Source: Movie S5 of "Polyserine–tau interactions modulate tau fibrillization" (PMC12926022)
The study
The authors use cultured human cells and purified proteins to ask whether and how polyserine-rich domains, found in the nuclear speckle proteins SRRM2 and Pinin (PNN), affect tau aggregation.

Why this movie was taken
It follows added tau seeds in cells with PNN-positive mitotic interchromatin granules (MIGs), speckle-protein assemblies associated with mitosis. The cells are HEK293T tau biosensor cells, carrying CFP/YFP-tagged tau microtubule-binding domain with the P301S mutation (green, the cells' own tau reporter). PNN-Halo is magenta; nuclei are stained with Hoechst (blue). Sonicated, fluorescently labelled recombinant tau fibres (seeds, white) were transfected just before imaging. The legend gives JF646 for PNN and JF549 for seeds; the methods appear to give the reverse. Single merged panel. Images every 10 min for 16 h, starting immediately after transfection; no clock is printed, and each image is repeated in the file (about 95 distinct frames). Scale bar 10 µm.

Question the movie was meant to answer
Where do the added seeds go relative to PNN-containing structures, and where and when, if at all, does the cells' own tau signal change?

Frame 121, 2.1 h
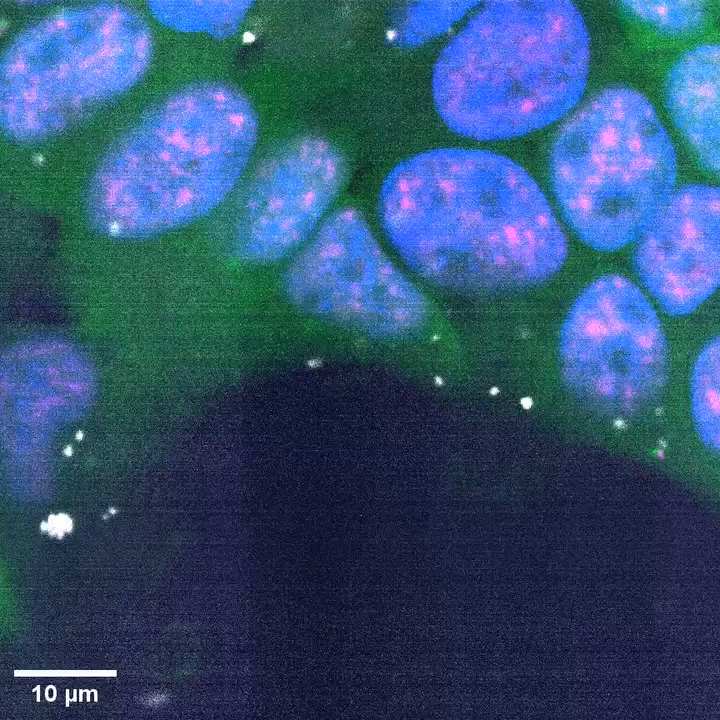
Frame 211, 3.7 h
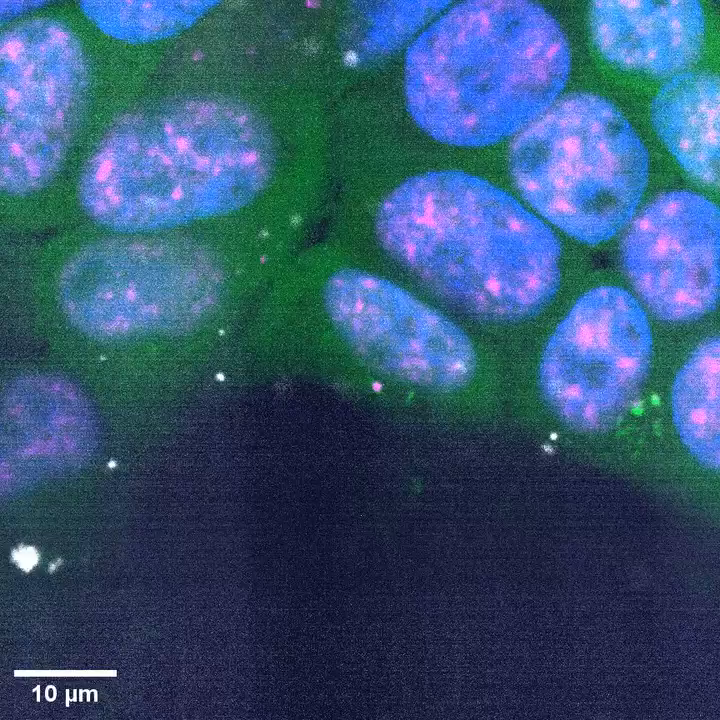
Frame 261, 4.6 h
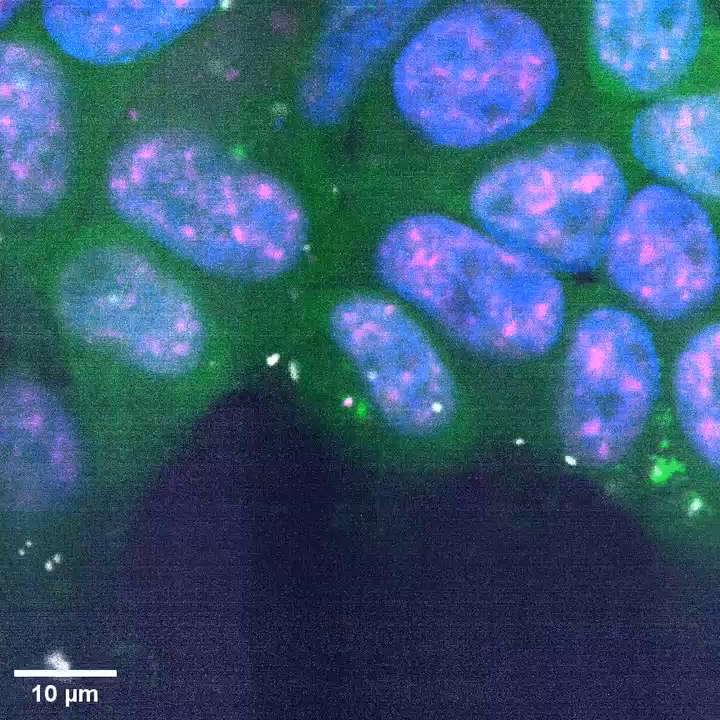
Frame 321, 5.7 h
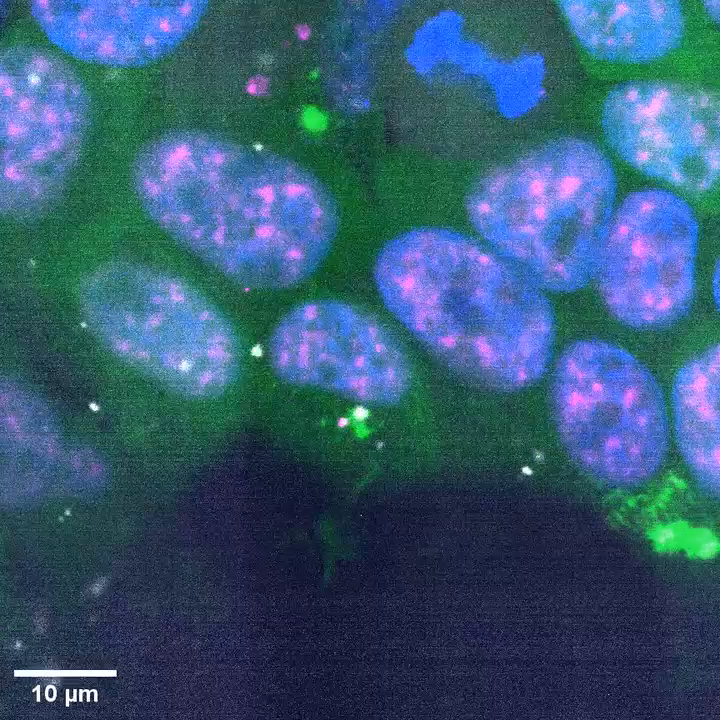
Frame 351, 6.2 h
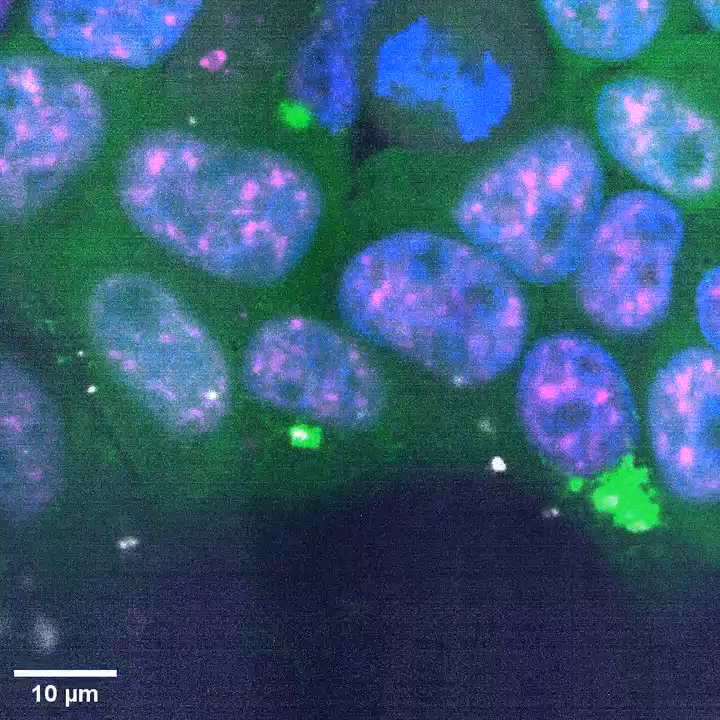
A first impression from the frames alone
Tau conversion follows the same timed order in two cells: cytoplasmic inclusion, nuclear-rim line, then foci at PNN speckles, without mitosis. Seen: in the right cell, cytoplasmic reporter appears at 2.0-3.2 h, rim signal at about 7.8 h and foci at 11.7-12.4 h. In the left cell the steps fall at about 3.6-4.6 h, 9.1-9.6 h and 14.8-15.0 h. Both cells take roughly 5-6 h to reach the rim and another 4-6 h to form foci, and neither visibly divides. Known: the same order is reported in other tau biosensor cells (preprint PMC12934672). Inference: the similar lags suggest a rate-limiting step at the envelope, such as making or importing a small seed-competent species, rather than random entry.

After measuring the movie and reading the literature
Tau clumps reach nuclear speckles without visible division
In two cells that were not seen to divide, the cell's own tau clumped beside the nucleus, then outlined part of the nuclear edge, then formed spots at speckle proteins inside the nucleus; this order is already published, and other cells show that the timing is not fixed.

Cells in this movie receive fluorescent tau seeds while their own tau reporter is watched for conversion. The first reader saw two cells pass through cytoplasmic inclusion, nuclear-rim line and nuclear foci, and read the similar lags as a slow step at the nuclear envelope.

What could not be tested comes first: there are no z-stacks, lamin marker, separate channels or inhibitors, so the cause is untested here. The order itself is seen in both cells. In the right cell, puncta appear at frames 161-181, a beaded partial rim at 411-421 and nuclear foci at 641-651. In the left cell the steps fall at about 261-281, 511-531 and 751-781. Neither was seen to divide. The file holds 91 images, so at 10 min each it spans 15 h; lags become about 4 h and 4 h. The foci are green-dominated while free seeds are neutral, and most lie at high PNN signal, although some automated peaks in the left cell do not. The rim score is weak around the whole perimeter, so the rim is partial and its onset was judged by eye.

The timing does not generalise. Of six cells scored in this movie, only these two share it. One goes from rim to spots within about 0-1.3 h, with spots less clearly free of seed; two have a rim but no foci by the end; one gains nuclear tau with no rim seen, though partly out of frame. By eye, two S3 cells form nuclear foci about 3-5 h after inclusions without a clear rim; three S6 inclusion sites show neither clear rim nor foci; one S4 cell has perinuclear puncta only. Scattered lags were the first reader's own refutation test. The movie's end shortens lags in late cells, so the spread is approximate.

The best account is published. PMC12934672, from the same laboratory, describes these three phases, assigns 80% of nuclear-aggregate cells to the non-mitotic route, finds no added seeds in nuclear aggregates, and shows that VCP inhibitors reduce nuclear foci while perinuclear assemblies persist, with import and integrity readouts unchanged. That makes production of new seeds a likely required step; it does not show whether entry is also slow. PMC8428099 had timed nuclear-envelope tau to about 6-9 h. In the source paper, Fig 1D includes a rim and nuclear spots at one panel's edge, without comment.

This is a clear example of a known process in two cells, with no evidence for a fixed timer.

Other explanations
(1) Timed, rate-limiting envelope or import step, about 7%. For: R and L share about 4 h + 4 h. Against: 4 of 6 scored cells do not show it, nor do S3 and S6; published import and integrity readouts unchanged. Late cells are censored by the movie's end, so their short lags are biased.
(2) Foci above or below the nucleus, or seeds, or bleed-through, about 6% for R and L. Against: they grow in place, appear together within the nuclear outline, and are green-dominated. For: no z-stack, merged RGB, some intermediate colours. Open for L3 and T's first spot.
(3) Rim is residual cytoplasm outlined as the nucleus empties, about 10-15% for its earliest stage. For: dims in the same window and whole-perimeter score is weak. Against: beaded, brighter than neighbouring cytoplasm, and rising in L to an 85th percentile of 56.
(4) Entry at mitosis, about 2%. Against: neither cell seen dividing, while another cell visibly divides in the field. Division before each cell was securely followed is not excluded.
(5) Focal drift sets apparent onset. Could explain the fading rim in R; does not readily explain foci growing over about 4 h.

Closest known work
Nearest, opened: PMC12934672 (bioRxiv 2026, same laboratory). Same: HEK293T tau biosensor cells; cytoplasmic aggregate, nuclear ring, then nuclear aggregates in speckles; 80% of nuclear-aggregate cells by this route, 20% after mitosis; imaging from seeding shows division is not required; nuclear aggregates lack added seeds and need VCP; the ring does not. 24% of cells had cytoplasmic aggregates only and 11% had both at 24 h. Different: mostly brain-homogenate seeds; no per-cell lag distribution in the passages read. What is left as new: only rough lags in a few cells.
Opened by passages: PMC8428099 (BMC Biol 2021), nuclear-envelope tau signals about 6-9 h after transduction and speckle-like beads in seeded 4RD-YFP cells; emphasis on phase separation and disrupted transport, which differs from the unchanged transport in PMC12934672.
Not opened (abstract only): PMC9934293, tau growth at SRRM2/PNN cytoplasmic assemblies; PMC11707990, VCP regulates early seed amplification.

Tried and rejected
Template and watershed tracking lost the nuclei; replaced with manual waypoints and frame-by-frame green sheets. The a check script stopped at plotting; R and L tables printed, but nuclei R2, C and D were largely rejected by the mask filter, leaving one usable R2 sample, five C samples and none for D. Whole-perimeter rim median was insensitive and counts against a complete ring. Nuclear depletion as an immediate trigger for foci rejected in R and L because it comes hours earlier. Delivered seeds as the foci rejected for R and L on colour, not settled for L3. S3, S4 and S6 were judged by eye, without the focus or rim measurement. In S6 one cell shows pale green at the nuclear edge touching its inclusion (frames 741-811), which could be overlap or entry; it was not resolved. S1, S2, S7, S8 not opened.

